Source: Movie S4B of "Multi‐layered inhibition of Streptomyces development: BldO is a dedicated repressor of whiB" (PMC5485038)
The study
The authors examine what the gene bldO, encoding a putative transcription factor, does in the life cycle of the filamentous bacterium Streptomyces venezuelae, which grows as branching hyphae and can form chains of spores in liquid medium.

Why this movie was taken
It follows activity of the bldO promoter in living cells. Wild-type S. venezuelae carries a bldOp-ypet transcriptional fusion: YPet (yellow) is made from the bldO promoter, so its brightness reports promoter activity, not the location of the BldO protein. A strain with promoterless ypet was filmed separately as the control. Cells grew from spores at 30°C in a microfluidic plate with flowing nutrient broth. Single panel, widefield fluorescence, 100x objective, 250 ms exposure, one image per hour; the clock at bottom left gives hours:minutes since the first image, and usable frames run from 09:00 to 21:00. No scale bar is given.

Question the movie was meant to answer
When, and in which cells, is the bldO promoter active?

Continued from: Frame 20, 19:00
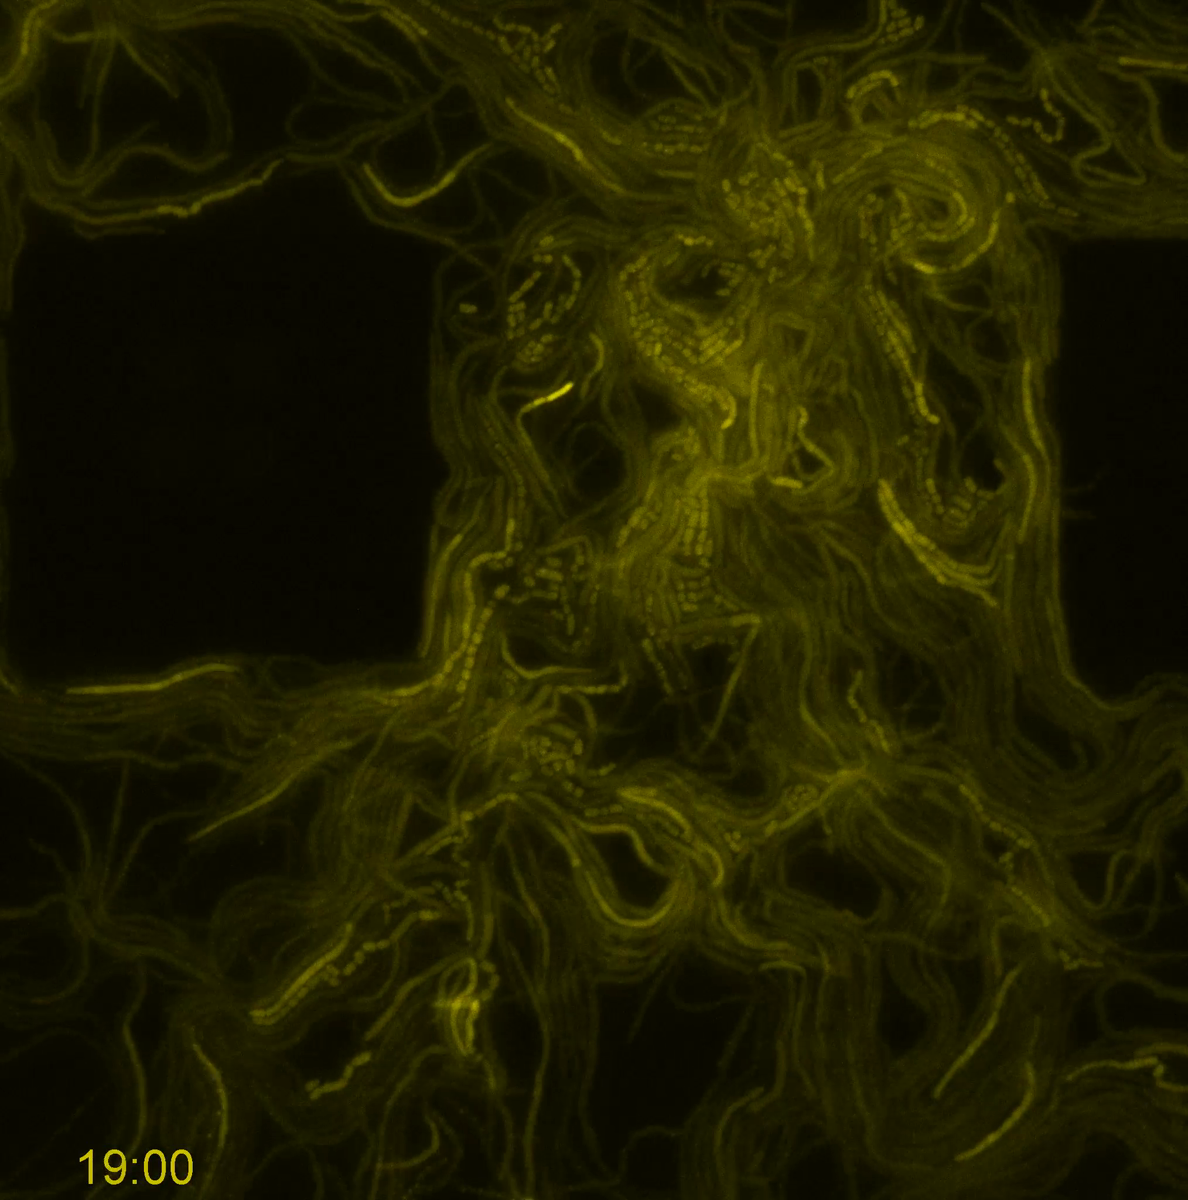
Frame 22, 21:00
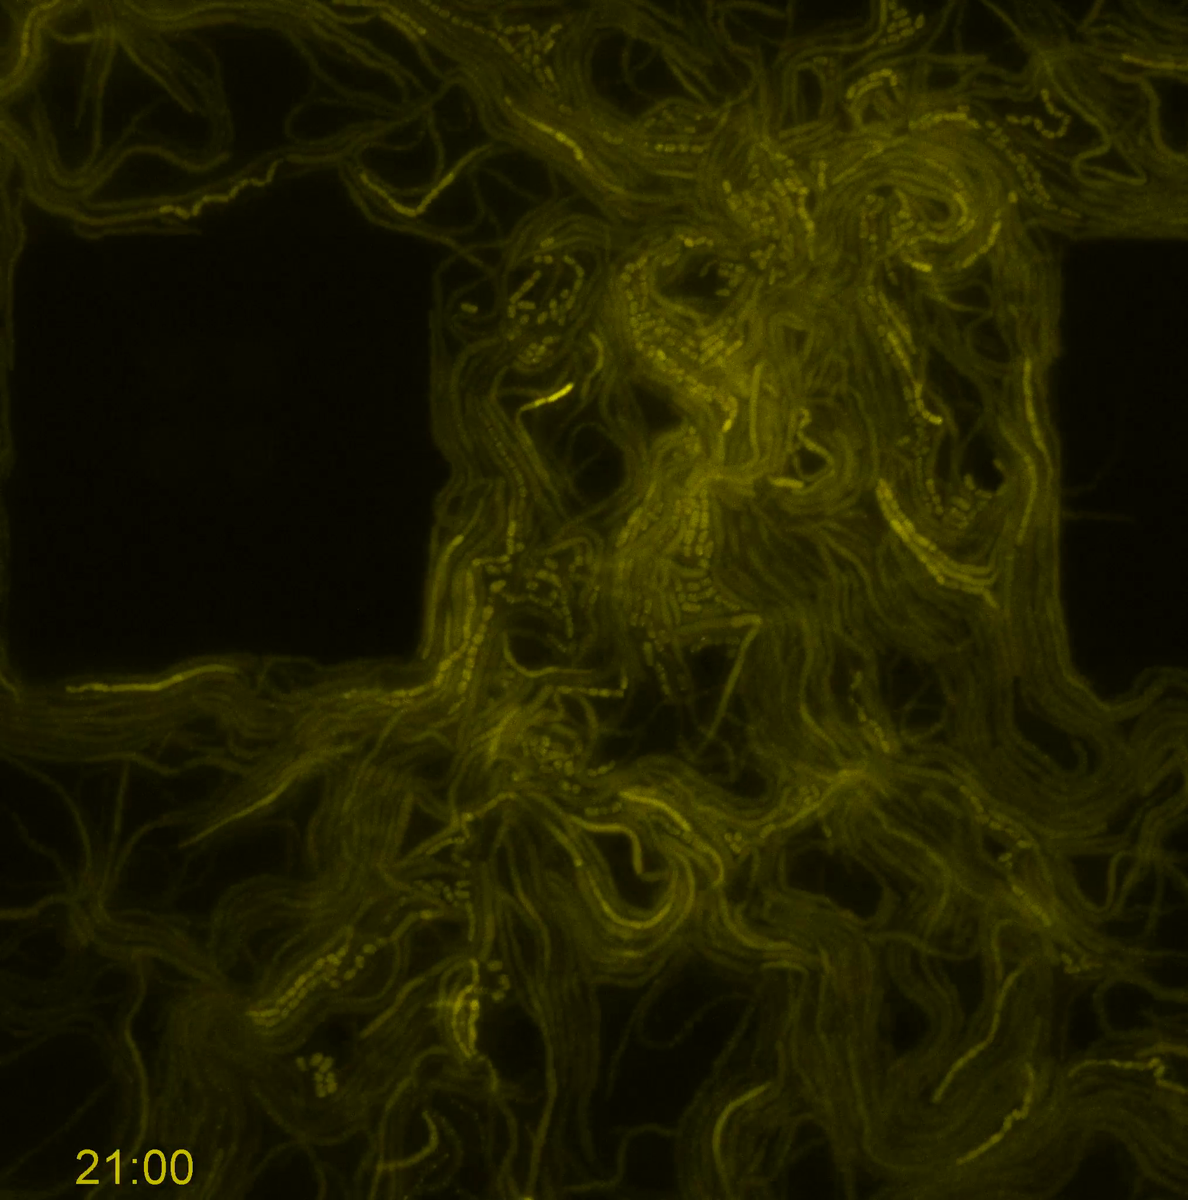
Chains made earlier are now maturing toward separation while later hyphae divide, so the colony holds several developmental stages at once. In the peripheral fan, the knobbly zigzag end breaks into distinct short compartments by 20:00 and is a compact cluster by 21:00. The paired chains nearby resolve into rows of rounded units, probably as completed septa split and junctions loosen; spore maturity cannot be judged from YPet.

The smooth curved hypha near the upper edge becomes angular and segmented, and another outer hypha buckles by 21:00. Both were bright beforehand, again placing bldO promoter activity before visible septation. The intensely bright stretch near the central coils still lacks a regular chain.

One bright outer hypha vanishes between 19:00 and 20:00, too abruptly for promoter shutdown with stable YPet; displacement or lysis is likelier. Most of the mycelium remains dimmer and unsegmented, yet it is not silent: even the faint outlying hyphae now typically stand out two to three times more than hyphae of the promoterless strain at the same hour. Weak bldO promoter activity is therefore probably widespread by now, and strong expression marks a subset, mainly hyphae approaching sporulation.

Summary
*Streptomyces venezuelae* grew as a branching mycelium and then converted selected hyphae into spore-like chains, with different hyphae converting at different times. YPet accumulates wherever the bldO promoter is used and, because it is usually stable, records past activity. At 09:00 the young colony barely exceeded background. From 10:00 to 11:00 individual hyphae in the older centre built up YPet, and by 13:00 recruitment had spread outward, including to a hypha still extending. The first hypha to brighten was also the first to divide, into short compartments by 13:00 and loose cells by 14:00. By 14:00–15:00 the central coils were dividing too, probably through ladders of FtsZ rings, as known in this genus. More hyphae followed at 16:00–17:00, and the peripheral fan, which had nearly stopped extending, divided between 17:00 and 19:00. By 21:00 chains were loosening into rounded units while later hyphae were still buckling and segmenting. Most of the mycelium stayed dimmer and unsegmented. Development therefore moved roughly from centre to edge, with commitment probably made compartment by compartment.

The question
The movie, read beside the promoterless strain, answers most of this. Strong bldO promoter activity appears from about 10:00–11:00 in a subset of hyphae before they visibly divide; 13:00 shows many bright, continuous hyphae, and 15:00 and 19:00 show the same hyphae or their later-maturing counterparts segmented. Activity can begin during tip growth. The promoterless strain forms spore-like chains as well but stays near background to 21:00, so the strong signal is not autofluorescence of developing cells. By 21:00 even dim, unsegmented hyphae exceed that control, so activity is probably widespread but graded, highest in hyphae nearing division. This comparison assumes that both films are displayed on the same scale, as their equal blank backgrounds suggest. Three points stay open. At 09:00 the signal is only slightly above the control on average and the ranges overlap, so weak expression during early growth is likely but not proven. Signal in chains at 17:00–21:00 may be inherited YPet, so shutdown cannot be timed. Promoter activity also does not reveal when BldO protein acts or whether it helps or restrains sporulation.

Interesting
1. The interval from obvious brightening to division is about three hours in the first hypha and central coils, roughly four in the hooked hypha near the upper edge and the far-side hypha, and up to about six in the long outer hypha that kept extending. Brightening therefore seems to forecast division, but on no fixed clock; hyphae that go on growing may take longer. Confidence is moderate, given few hyphae and hourly frames. Test: image every ten minutes with FtsZ tagged in a second channel.

2. An intensely bright stretch near the central coils, apparently walled off from a dimmer neighbour, kept gaining YPet until about 20:00, reached roughly twice the brightness of other hyphae, and still had no regular chain at 21:00. It may be a stalled compartment, perhaps one where too much BldO blocks division, or a slow or dying one. Confidence is low. Test: membrane and viability stains, longer imaging, and forced bldO expression.

3. Spores of this strain were already bright at the start, whereas the spore visible in the promoterless film was faint, and the glow faded as they germinated. Spores probably inherit YPet made when their parents sporulated, which fits a long-lived reporter diluted by growth. New chains accordingly dimmed by only about a tenth, partly recovering later in one case, so this dip is weak evidence for shutdown. Confidence is moderate for inheritance and low for shutdown. Test: express YPet from a constitutive promoter, or use a destabilised YPet to follow current promoter activity.

